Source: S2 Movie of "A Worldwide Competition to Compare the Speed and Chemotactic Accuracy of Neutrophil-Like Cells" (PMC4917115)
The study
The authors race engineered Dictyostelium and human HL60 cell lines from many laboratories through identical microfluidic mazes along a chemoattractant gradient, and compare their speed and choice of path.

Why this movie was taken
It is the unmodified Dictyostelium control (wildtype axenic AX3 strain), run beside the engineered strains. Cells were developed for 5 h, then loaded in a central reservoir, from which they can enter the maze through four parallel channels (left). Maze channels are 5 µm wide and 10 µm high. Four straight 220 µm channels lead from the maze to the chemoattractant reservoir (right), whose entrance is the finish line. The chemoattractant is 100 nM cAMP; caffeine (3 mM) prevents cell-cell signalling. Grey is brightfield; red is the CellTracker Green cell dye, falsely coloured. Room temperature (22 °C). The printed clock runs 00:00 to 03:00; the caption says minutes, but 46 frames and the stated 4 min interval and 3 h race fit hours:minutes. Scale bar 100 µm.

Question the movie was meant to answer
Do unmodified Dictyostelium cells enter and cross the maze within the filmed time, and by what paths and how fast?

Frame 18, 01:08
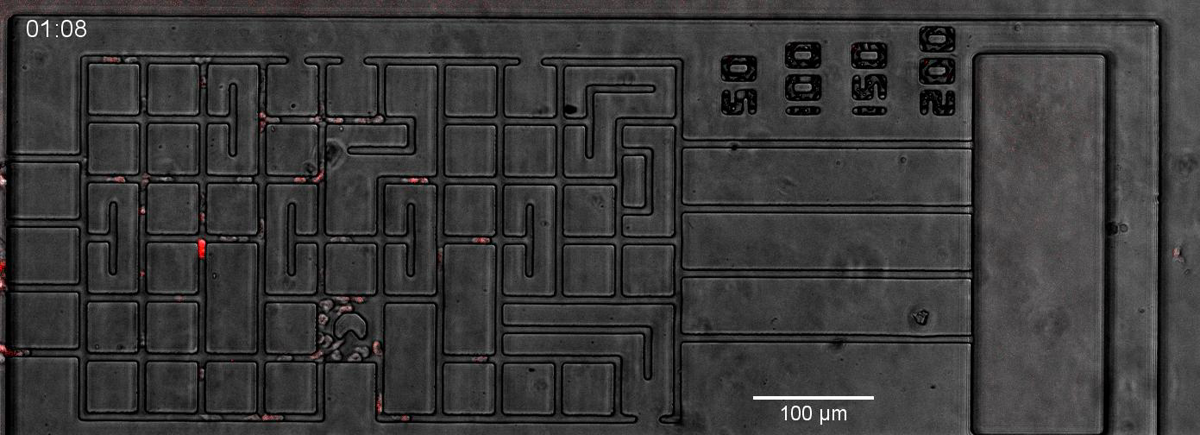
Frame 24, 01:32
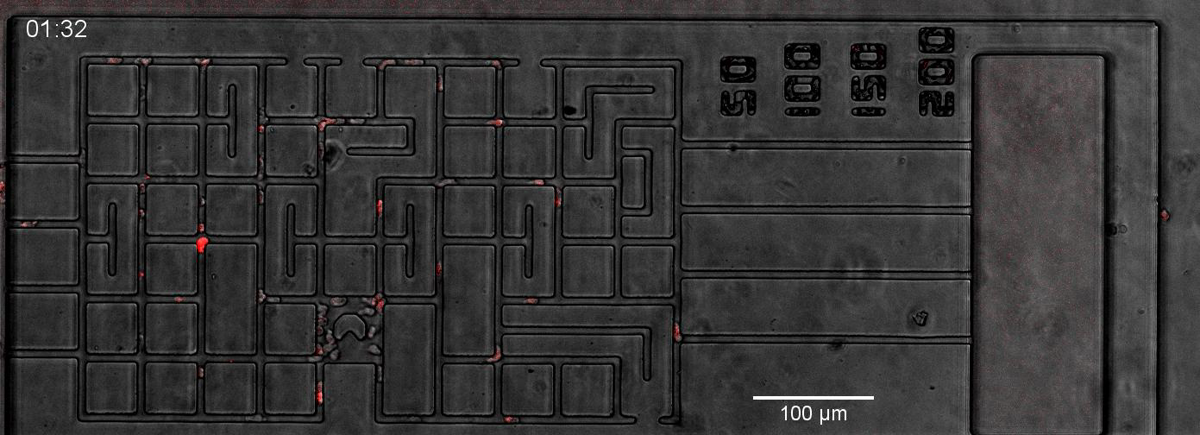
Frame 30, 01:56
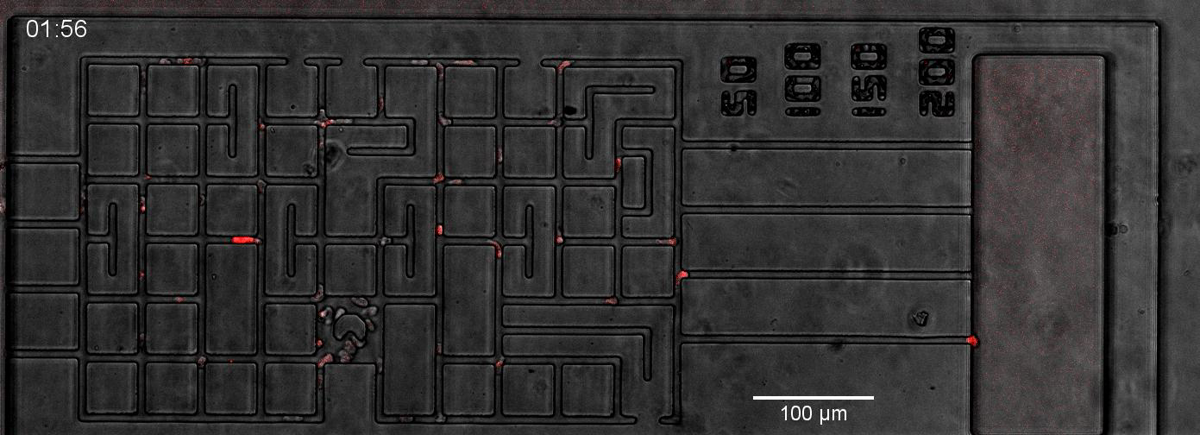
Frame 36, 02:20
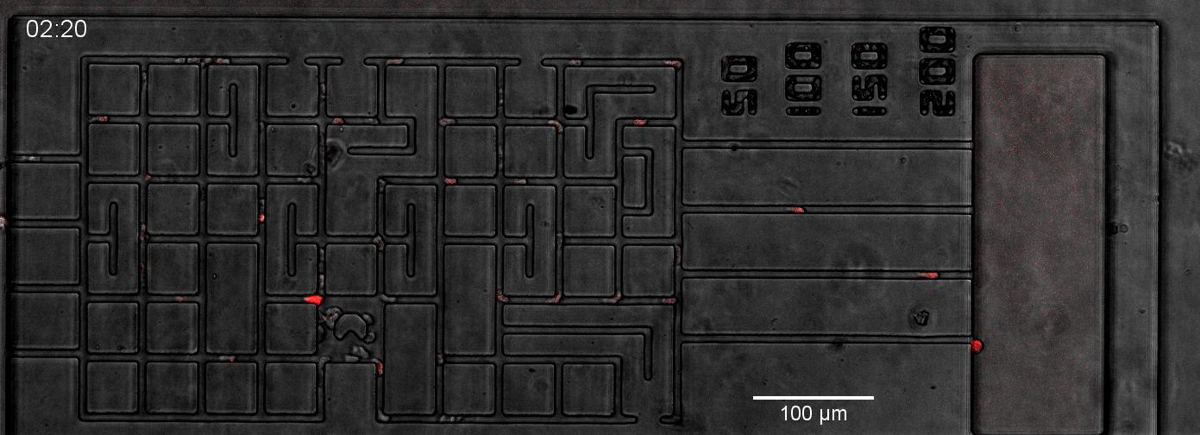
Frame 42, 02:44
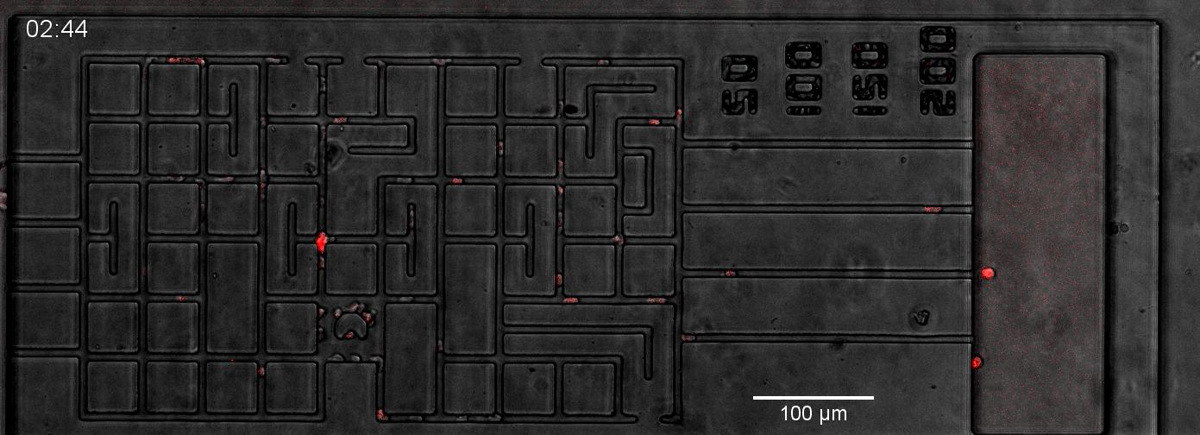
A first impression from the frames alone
Amoebae make full U-turns in straight entry channels, crawling back toward the loading reservoir and then returning. Seen: around 01:12-01:16 a labelled amoeba leaves the first perpendicular channel. By 01:20-01:24 it, or a look-alike, is back near the reservoir mouth, about 50 µm down the imposed gradient at roughly 7 µm/min. A similar cell comes forward from 01:32 and is at the first junction by 01:36. In another entry channel an elongated amoeba shifts back about 30 µm between 02:12 and 02:20, then forward about 35 µm by 02:28. No blocker is visible. Inference: late in the race the gradient near the loading side may be flat or locally inverted, through cAMP breakdown by the cells ahead. The dense loading crowd might instead attract (incomplete caffeine block of relay), or cells may repel one another. The near-normal backward speed suggests re-polarised cells rather than passive drift. Identity across 4 min gaps is probable, not proven.

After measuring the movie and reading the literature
Some amoebae turn back toward the start
In a maze race, two of the few slime-mould amoebae still using the entry channels after the first rush crawled back toward the starting chamber and then came forward again, one of them probably going all the way back to the chamber's mouth; the cause was not tested.

The cause of these U-turns is untested: cAMP was not imaged, no mutant or drug control exists, and the crowded first 40 min gave no reversal rate to compare. What is seen is a small number of clear events.

In the control movie four entry-channel episodes were detected after frame 10. Three include backward movement and two are back-then-forward. One amoeba crawls about 52 µm back to the reservoir mouth from 01:16 to 01:24, pauses, and is at the first column again by 01:36. It touches the crowd, so its identity is probable only. A second moves back about 33 µm and forward about 35 µm between 02:12 and 02:28, alone in its channel, so its identity is strong. A third leaves to the reservoir and does not return. Drift is too small to matter.

The first cell had probably just turned at a junction holding parked cells, and later went in and out of a dead end. The first reader's 'no blocker' therefore fails for this cell but holds for the second.

In the other Dictyostelium movie 3 of 8 clear episodes include backward crawling and 5 of 8 are forward only; none shows the full return. The HL60 movies could not be scored. So backward runs repeat, but the back-and-return pattern rests on two control cells.

The best guess is that these cells sense a weak or flat gradient and wander, perhaps because cells ahead break down cAMP. Two control finish-channel cells stall late and one Team 12 cell reverses there. Other measurements go against a general fading. The first U-turn precedes the fastest control finish run. A later Team 12 cell ran at about 16 µm/min against about 9 for the first. Entry continued to the end in Team 12, whose first reversal was already at 00:44. Any loss of guidance would have to be local. Parked cells, crowd attraction and ordinary random turning remain open.

The paper does not report these retreats; its figures were all opened, and its analysis favours finishers and shortest paths. Undirected cells behind a directed front are already known in Dictyostelium. What remains new is the maze setting, a modest caution about assuming a steady gradient.

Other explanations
1. Encounter with parked cells (repulsion, plugging, local sink): ~0.2 as sole cause. For: A at a junction with parked cells; the S1 channel 2 cell beside a rounded cell. Against: B reverses inside an empty channel; A turns forward with nothing visible behind it but the crowd. Only 2 cells, not compared with chance encounters.
2. Attraction by the loading crowd (incomplete caffeine block or another signal): ~0.15. For: A and the channel 4 cell reach the mouth, and S1 cells go back to a dense crowd. Against: A and B come forward again. Pulses cannot be tested at 4 min sampling.
3. Ordinary random reversals in a normal gradient: ~0.1. For: few events, no early rate to compare. Against: the paper's Dicty tracks show almost no down-gradient flux, but those are selected cells.
4. Device or source decline without cells: part of the weak-gradient case, ~0.1. Against: fluorescein stable >6 h.
5. Flow: <0.03. Swapped cells: ~0.1 for A at the mouth, <0.02 for B. Drift excluded.

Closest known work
Nearest: PMC4794234 (opened by keyword; Tweedy 2016). Same: Dictyostelium, directed leading group, undirected randomly walking cells behind, caused by attractant breakdown; also shows breakdown altering imposed cAMP gradients. Differs: folate under agarose and bridge chambers. What is left as new is only the setting: retreat and return of single cells in the entry channels of a caffeine-treated cAMP maze, cause untested.
PMC7066204 (opened by keyword): at 30 nM a small wave consumes all attractant and many cells are left behind; no channel U-turns in the passage read.
PMC7849737 (opened by keyword): Dictyostelium in straight channels with cAMP; included only up-gradient cells and the first of each train, so reversals were excluded by design.
PMC4992739 and PMC8595366 (abstracts only): model of single cells altering local cAMP; HL60 reversal in straight channels by optogenetic receptor activation.
PMC7568237 (Dictyostelium decisions in confined networks): not available.

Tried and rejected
Drift and repeated frames: rejected. Early-versus-late rate: could not be run, f1-8 too crowded. 'Guidance fades at both ends' as support for A: withdrawn, because A turned before the fast first finisher and an S1 later cell outran the first. 'Stall only behind an occupied finish exit': fails in S1 at f26-28. HL60 as negative control: not testable. 'No blocker visible': wrong for A, right for B.

